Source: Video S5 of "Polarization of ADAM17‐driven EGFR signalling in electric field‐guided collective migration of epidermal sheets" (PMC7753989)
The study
The authors apply direct-current electric fields of about wound strength to cultured monolayers of HaCaT cells, a human keratinocyte line, film them by time-lapse, and test what ADAM17 and EGFR signalling do in the cells' response.

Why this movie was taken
It tests EGFR with AG1478, an EGFR tyrosine kinase inhibitor (10 µM in the methods). Left panel: control; right panel: AG1478. Both are labelled 100 mV/mm. The white arrow at top left of each panel runs from + (anode, left) to - (cathode, right). Transmitted-light greyscale images, no fluorescent marker. Red dots and lines and blue arrowheads are drawn overlays, apparently marking selected tracked cells and their paths; the paper does not explain them. The methods give one image every 5 min for 6 h; no clock is printed. White scale bars have no printed value (50 µm in the matching figure), and their lengths differ between panels in the first frame, so magnification may differ.

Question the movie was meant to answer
How do cells in the sheet move in an electric field, in direction and speed, with and without the EGFR inhibitor?

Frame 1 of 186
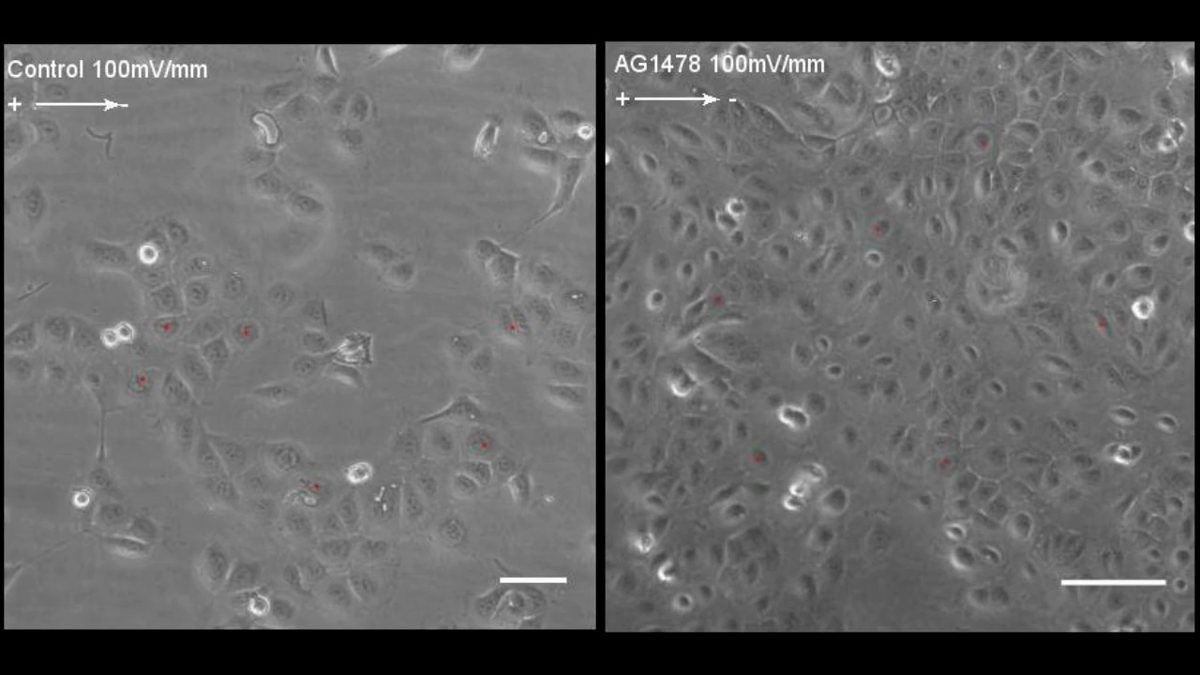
These HaCaT keratinocytes model the epidermal sheet that must crawl to close a wound. In skin, a break short-circuits the transepithelial potential, so current flows out through the wound and makes it the cathode. In other studies many keratinocytes migrate cathodally, with EGFR polarized toward that side, but HaCaT cells have been reported going either way: to the cathode at 200 mV/mm (PMC7163358), or to the anode at 50-200 mV/mm (PMC10365154, PMC11763975), with F-actin polarized there and random movement when no field is applied. ADAM17 can feed this pathway by shedding EGFR ligands such as HB-EGF. AG1478 blocks EGFR's kinase, so the experiment asks whether receptor signalling supplies the direction, the speed, or both.

At this starting point neither population shows an obvious common polarity along the field, and the marked cells have no paths yet. Control cells form flat, loosely joined islands with wide gaps and free edges; a few extend long, thin processes. AG1478-treated cells form a nearly continuous, tightly packed sheet. That matters, because crowding and junctions alone can restrain migration, and the differing scale bars mean that speeds cannot be compared directly by eye. Bright, rounded cells in both panels are probably mitotic or poorly attached; the touching pair in the control may be newly divided daughters.

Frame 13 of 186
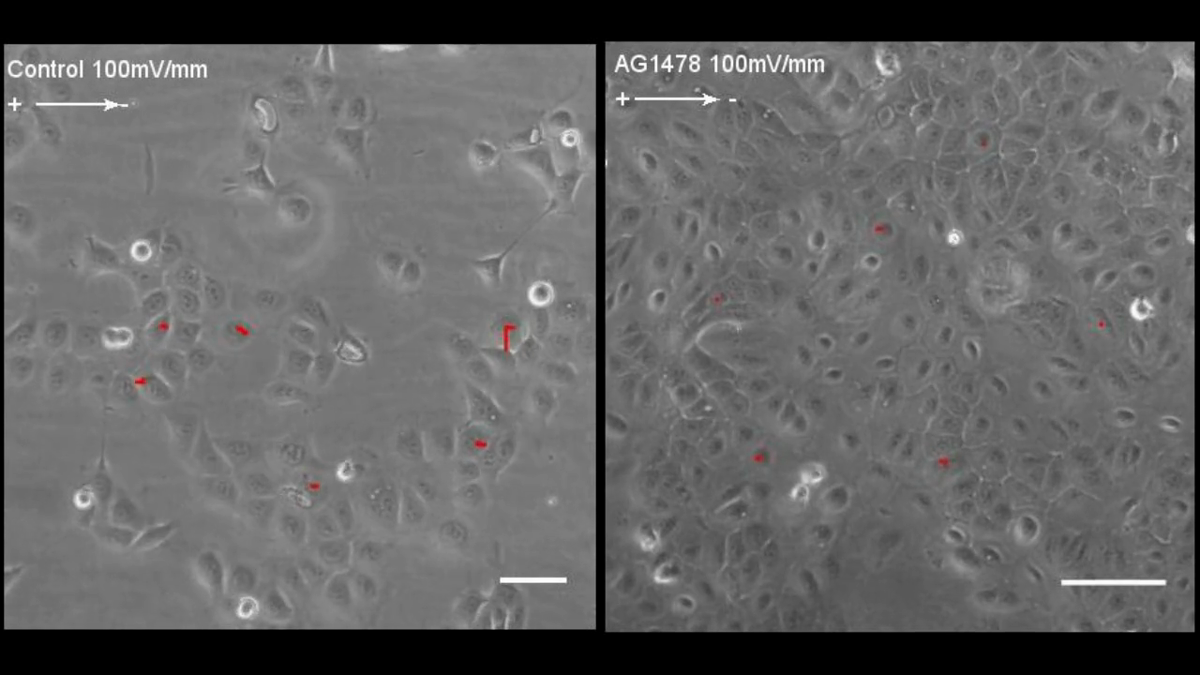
Neither population has yet settled on a common heading in the first 40 min or so. The control keratinocytes are active, but their paths stay short: several marked cells drift slightly toward the anode, cells in the anode-side half of the field lean the same way, and those in the cathode-side half do not. One marked cell in the cathode-side island turns almost perpendicular to the field as a neighbour crowds against it, so local contacts and free edges probably still compete with the field. A lag would fit the time needed to redistribute receptors and rebuild actin protrusions, although this interval cannot show those steps. Beside that cell, another rounds up from an oval into a bright sphere, consistent with entering mitosis or losing adhesion.

Marked AG1478-treated cells barely move, but without a firm directed response in the control this cannot yet be credited to EGFR inhibition. Their sheet is not inert: several bright, rounded cells flatten and polygonal borders become clearer, so adhesion and spreading continue with the inhibitor present. Those flattening cells were more likely newly divided or still attaching than dying. The control pair stays rounded and joined, leaving its division unconfirmed.

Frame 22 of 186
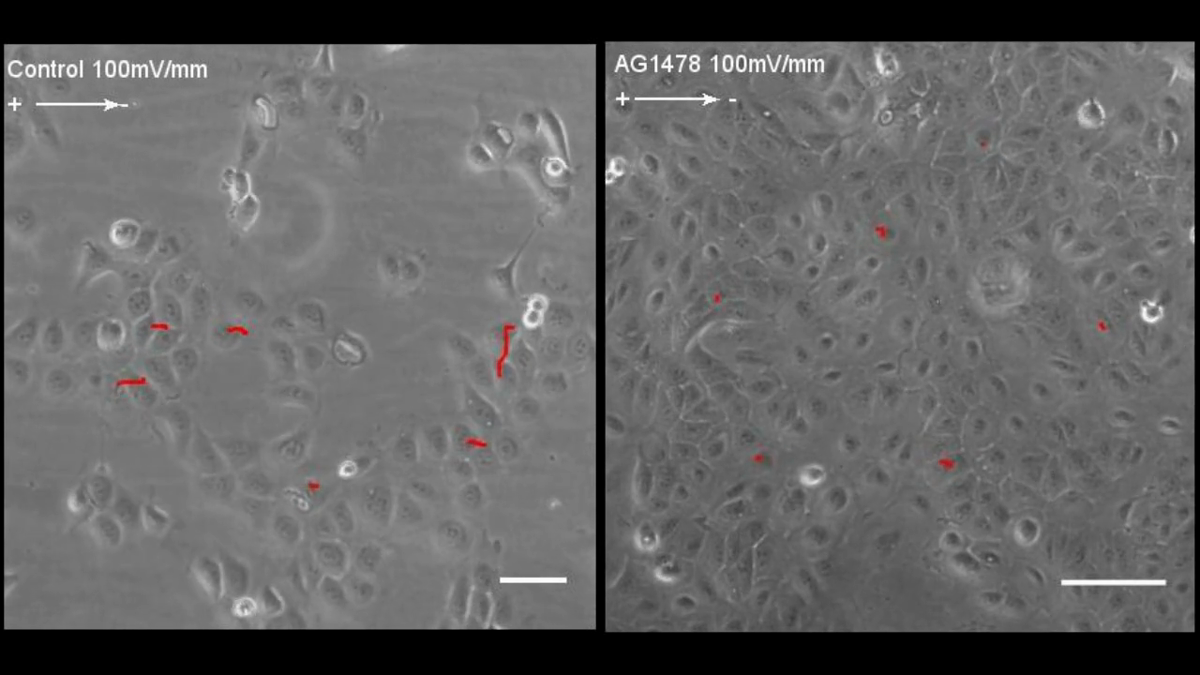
Control keratinocytes now take up a shared anodal bias. Four marked cells extend their paths mainly toward the anode and the islands as a whole shift the same way, while the cell in the cathode-side island keeps crawling across the field and the lower-island cell hardly moves. A fixed speck on the substrate does not shift toward the anode, so this is not stage drift. The bias emerges at roughly 40-70 min, fitting a response that needs time to build, and it matches the anodal migration reported for HaCaT in other work (PMC11763975); neighbours and earlier polarity probably still override it in single cells.

The sphere beside that island cleaves into two touching daughters, so its earlier rounding was mitotic, not loss of adhesion. Elsewhere in the control, the bright pair in the anode-side island flattens, consistent with re-spreading, and a cell near the lower anode side loses its long process.

Marked AG1478-treated cells remain nearly stationary. One bright cell in their sheet newly rounds up, possibly for mitosis, while one of two touching spheres on the lower anode side darkens and flattens over a few images, so it re-spreads. Reduced motility fits EGFR inhibition, but the denser packing remains an equally plausible restraint.

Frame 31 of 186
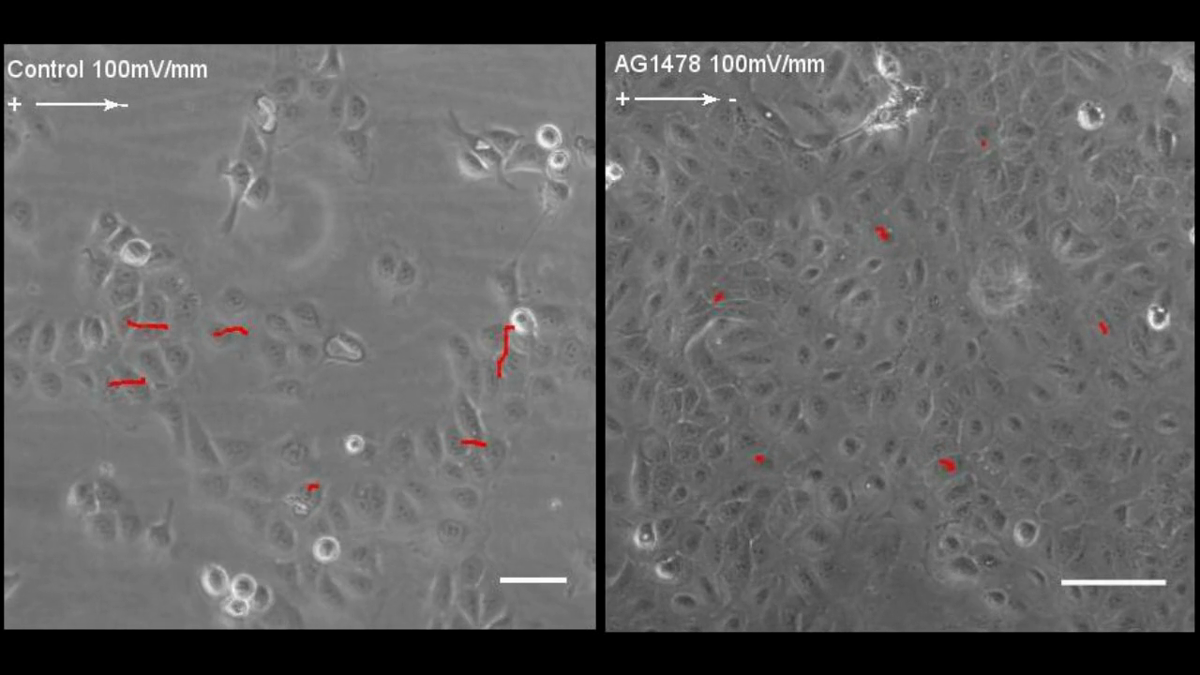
Control keratinocytes keep crawling toward the anode, and the islands shift with the marked cells. Of three marked cells in the anode-side island, the uppermost advances farthest and its neighbours more slowly. The cathode-side cell that had been crossing the field has stopped extending its path. A common heading with such uneven progress suggests that a shared cue sets direction while each cell's contacts and adhesion set its pace.

Several control cells exchange crawling for rounding. One flat cell in the lower island pulls in its corners and becomes a smooth, attached sphere, probably entering mitosis; others round at the lower margin and in the upper cathode-side cluster. The two daughters beside the crosser turn until they overlap: one stays round while a flat crescent appears against it, most likely its sister starting to spread.

Marked AG1478-treated cells still barely move. The remaining bright sphere on the lower anode side dims over about 25 min while its dark cell body stays in place, so it too flattens rather than detaching. A ragged bright patch appears at the upper edge, perhaps cells retracting or lifting.

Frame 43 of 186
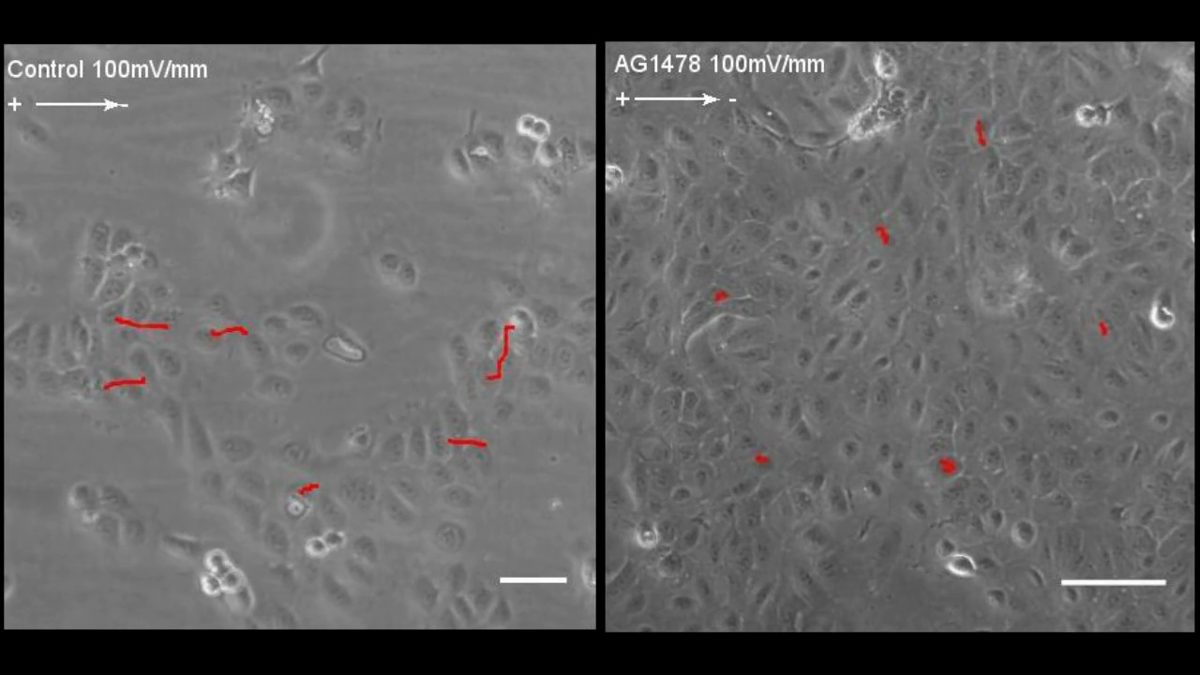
Control keratinocytes are completing mitosis while others keep crawling toward the anode. The sphere in the lower island pinches into two blebbing daughters, the cluster of spheres at the lower margin multiplies into smaller bodies, and the rounded cell above the anode-side island divides and begins to flatten. A third sphere, in the upper cathode-side cluster, also becomes a doublet, so much of the recent rounding was mitotic. Dividing cells lose most of their spread adhesions and probably cannot be steered until they re-spread.

The cathode-side crosser has turned toward the anode, so its stop was only a pause. The anode-side trio slows, and two cells in the upper chain take on ragged, granular shapes, probably stressed or dying.

AG1478-treated cells also divide: one sphere splits near the upper cathode-side edge and blebs, then one half darkens and flattens while the other stays round. EGFR signalling mainly promotes entry into the cycle, so already committed cells could finish. All six marked cells essentially stay in place; the one path that suddenly lengthens across the field does so because its mark moves onto a dark cell body that was already beside it, not because the cell ran.

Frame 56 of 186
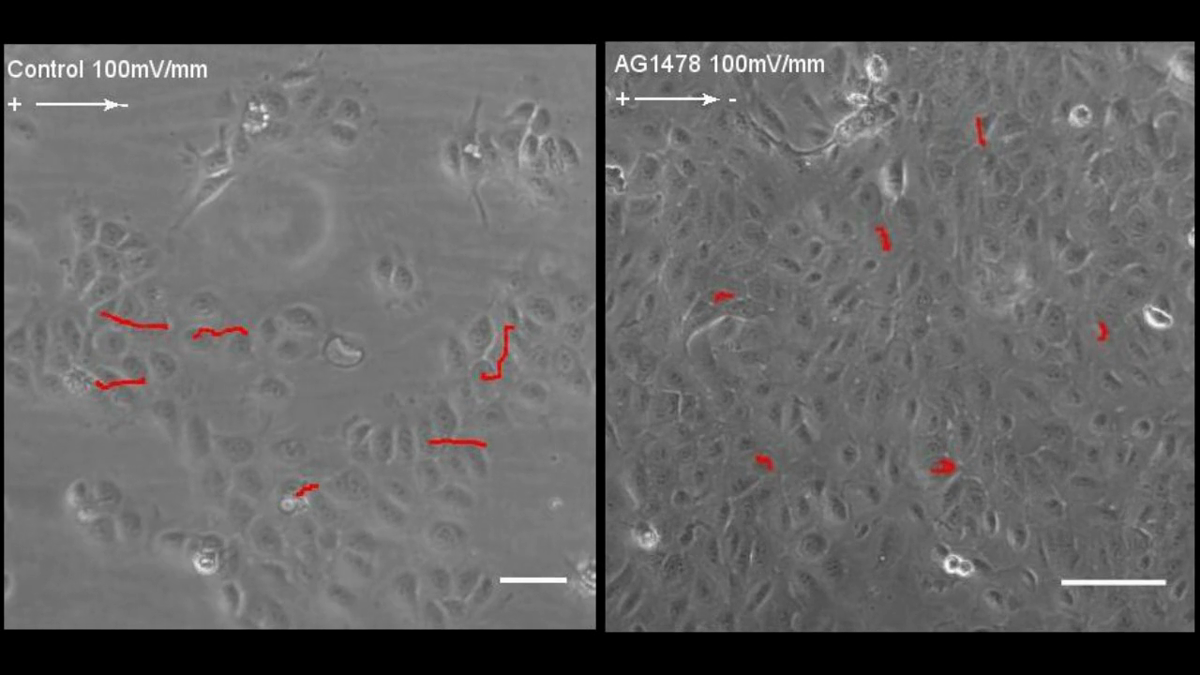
Control keratinocytes keep advancing toward the anode, about three hours in, and the shared direction is hard to credit to local cues. The trio and the cell in the cathode-side chain extend nearly parallel paths from separate islands, and most of the population shifts the same way. These cells are probably reading the field as an anodal cue: this movie has no zero-field panel, but in the same study's no-field movie HaCaT cells wander without a common heading, whereas their field-exposed counterparts move anodally.

Control daughters regain adhesion quickly. The lower pair flattens into its island, and the upper cathode-side pair spreads with a distinct border between them. Two neighbouring cells in the upper chain repeatedly extend and withdraw long processes, so they are not simply dying. A cell in the anode-side island turns granular, possibly blebbing.

Marked AG1478-treated cells creep briefly in differing directions, suggesting residual motility without a strong shared heading, although packing still confounds this. A lower sphere becomes a doublet, consistent with division, while a cell near the upper edge starts rounding. Near the upper cathode-side edge one half of the earlier doublet has flattened and the other remains a sphere, so its daughters are probably re-spreading at different times.

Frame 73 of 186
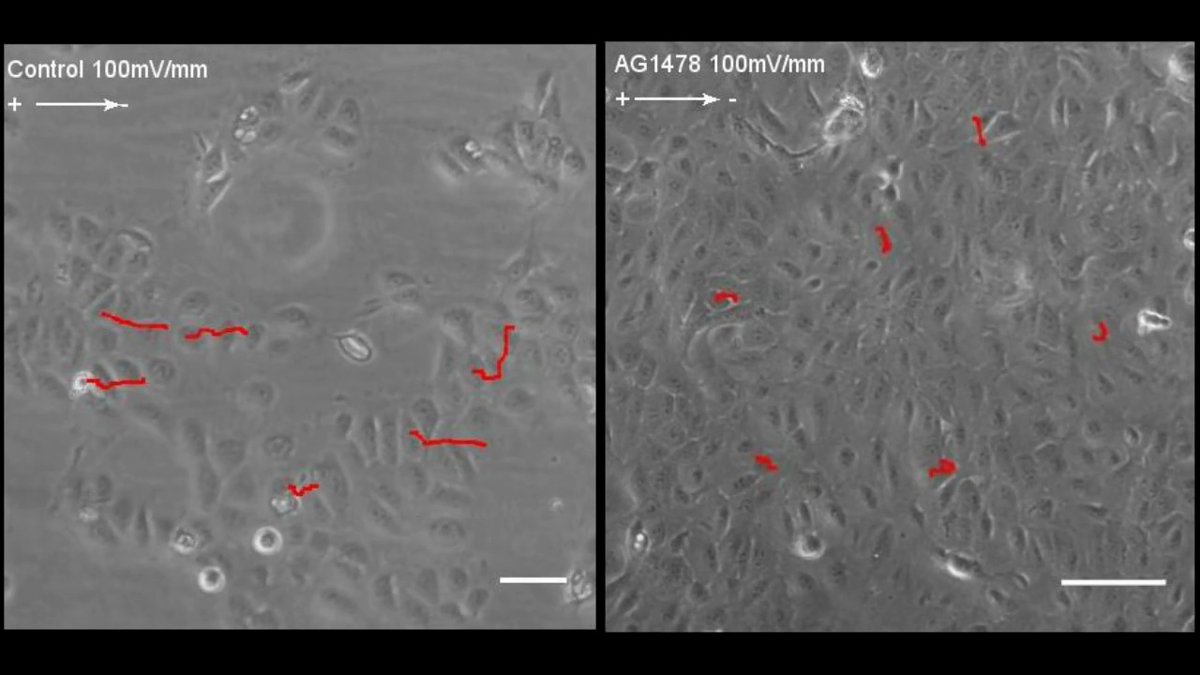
Control keratinocytes keep their anodal heading but slow unevenly. The cell in the cathode-side chain gains most ground and veers slightly across the field, while the anode-side trio nearly stalls, its uppermost member adding no visible path. The shared heading still suggests a field cue, with each cell's adhesion and crowding probably setting its speed.

In the lower control island, two flat cells round in turn into smooth, attached spheres, probably entering mitosis. The granular cell beside the trio instead contracts into a rough, bright body that persists, more like blebbing death than division. In the upper chain, the ragged cell goes on extending and withdrawing processes, so protrusion continues without stable adhesion or net travel.

AG1478-treated cells still barely travel, yet they remodel. The lower doublet re-spreads, the upper cathode-side sphere flattens, another cell rounds, and the bright cell near the upper edge becomes lobed, possibly dividing. EGFR inhibition has therefore not abolished shape change or spreading; whether it or packing limits travel remains unresolved.

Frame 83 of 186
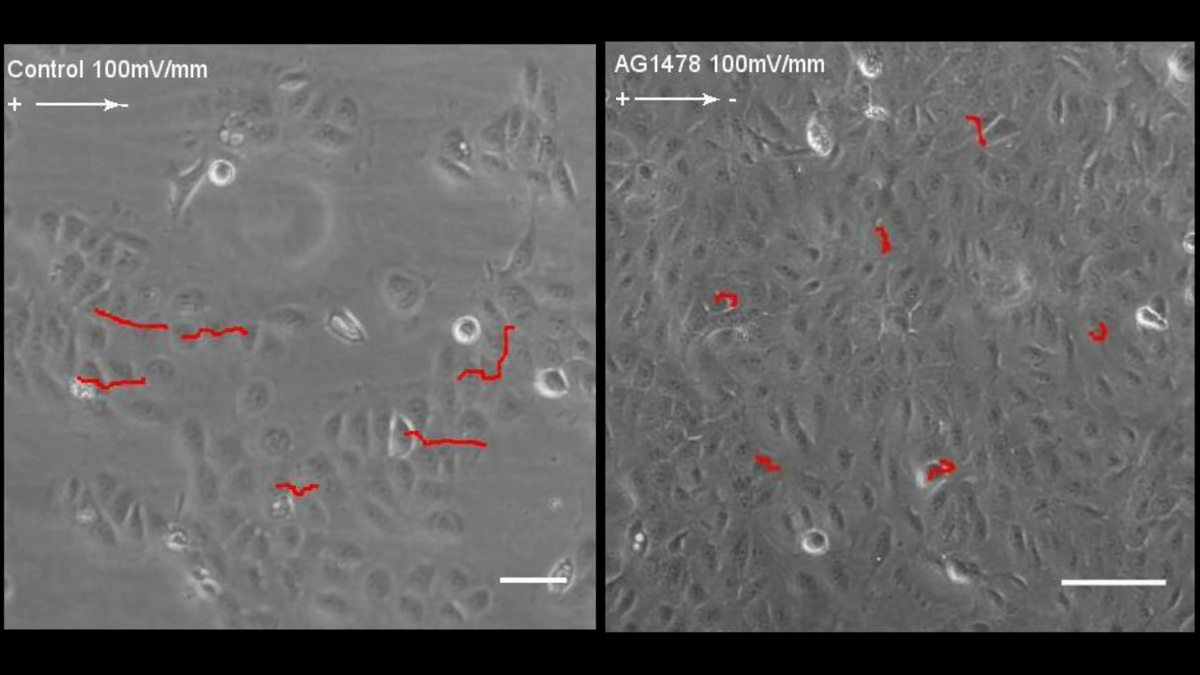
Control keratinocytes keep moving toward the anode while more of them leave the crawling state to divide. All six marked cells gain slight anodal ground; the former crosser now moves along the field axis, strengthening the case for a shared cue. In the lower island, both spheres cleave in turn, and their daughters begin to flatten, confirming the suspected mitoses. Two cells in the cathode-side group and one in the upper chain then round up. The upper-chain sphere comes from the lower of the two process-bearing neighbours, which had withdrawn a long process shortly before, so its cycling protrusions did not signal irreversible damage; its partner goes on protruding. The marked chain cell itself now contracts into a bright wedge around the tip of its own path, so this leading crawler is probably losing adhesion to enter mitosis.

AG1478-treated cells still lack clear net travel, yet contractility persists: one mid-sheet cell draws in, leaving star-like processes, and one of the marked cells brightens and draws in too. The lobed upper cell flattens, consistent with finished division, while the ragged patch resolves into two compact bodies, probably detaching cells.

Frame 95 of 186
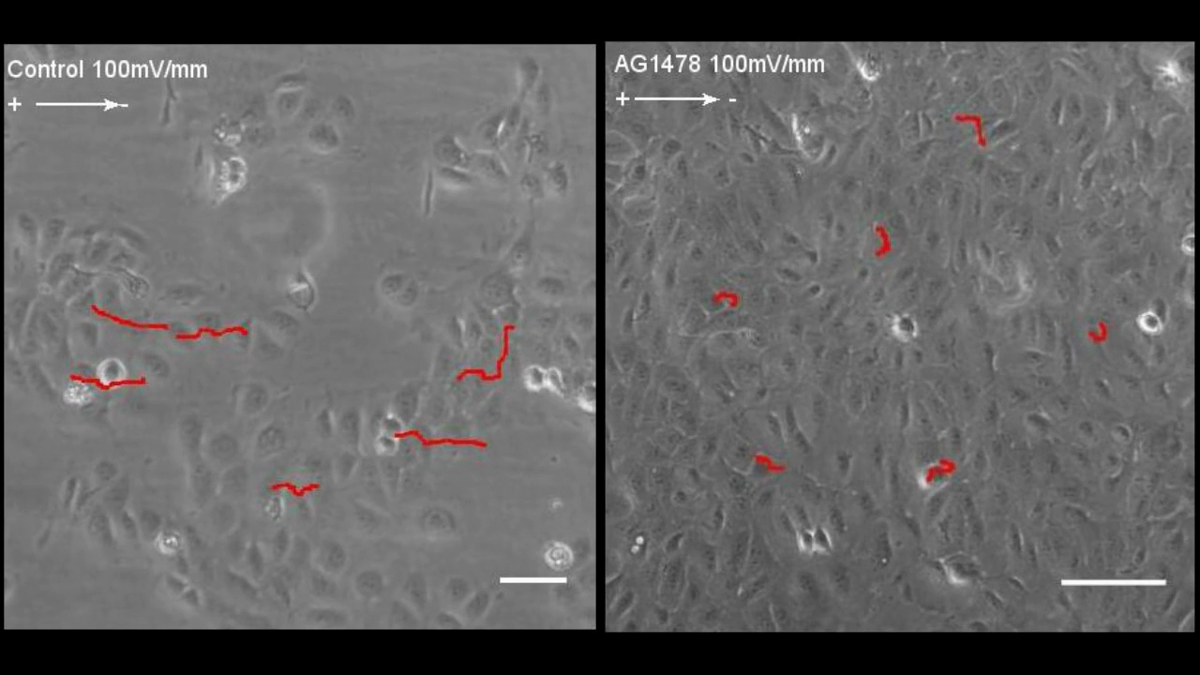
Division is now pulling much of the control population out of crawling, including a marked cell, while the islands as a whole keep drifting anodally. The marked chain cell rounds from its wedge shape and cleaves into two daughters, with the tip of its path left between them, so its slower progress here is a mitotic pause rather than loss of the cue. The sphere near the former crosser also cleaves and its daughters flatten; its cathode-side neighbour and the upper-chain sphere divide, the latter against its process-bearing partner. Another cell rounds within the anode-side trio, just behind the marked lower cell.

An unmarked, contracted, refractile cell that had sat almost still in the open gap for some four hours now crosses it obliquely toward the anode, outrunning every marked cell. It shows that a cell can move fast without neighbours, but not that contacts are a brake: in this study's own comparison, isolated cells travelled less than cells in a monolayer.

AG1478-treated cells also keep dividing without clear net travel. The lower sphere splits, and the star-shaped cell rounds up, its thin processes probably retraction fibres left as it enters mitosis. One compact upper body breaks away from the sheet's edge, supporting detachment. Mitotic contractility therefore persists with the inhibitor, but crowding still confounds its effect on migration.

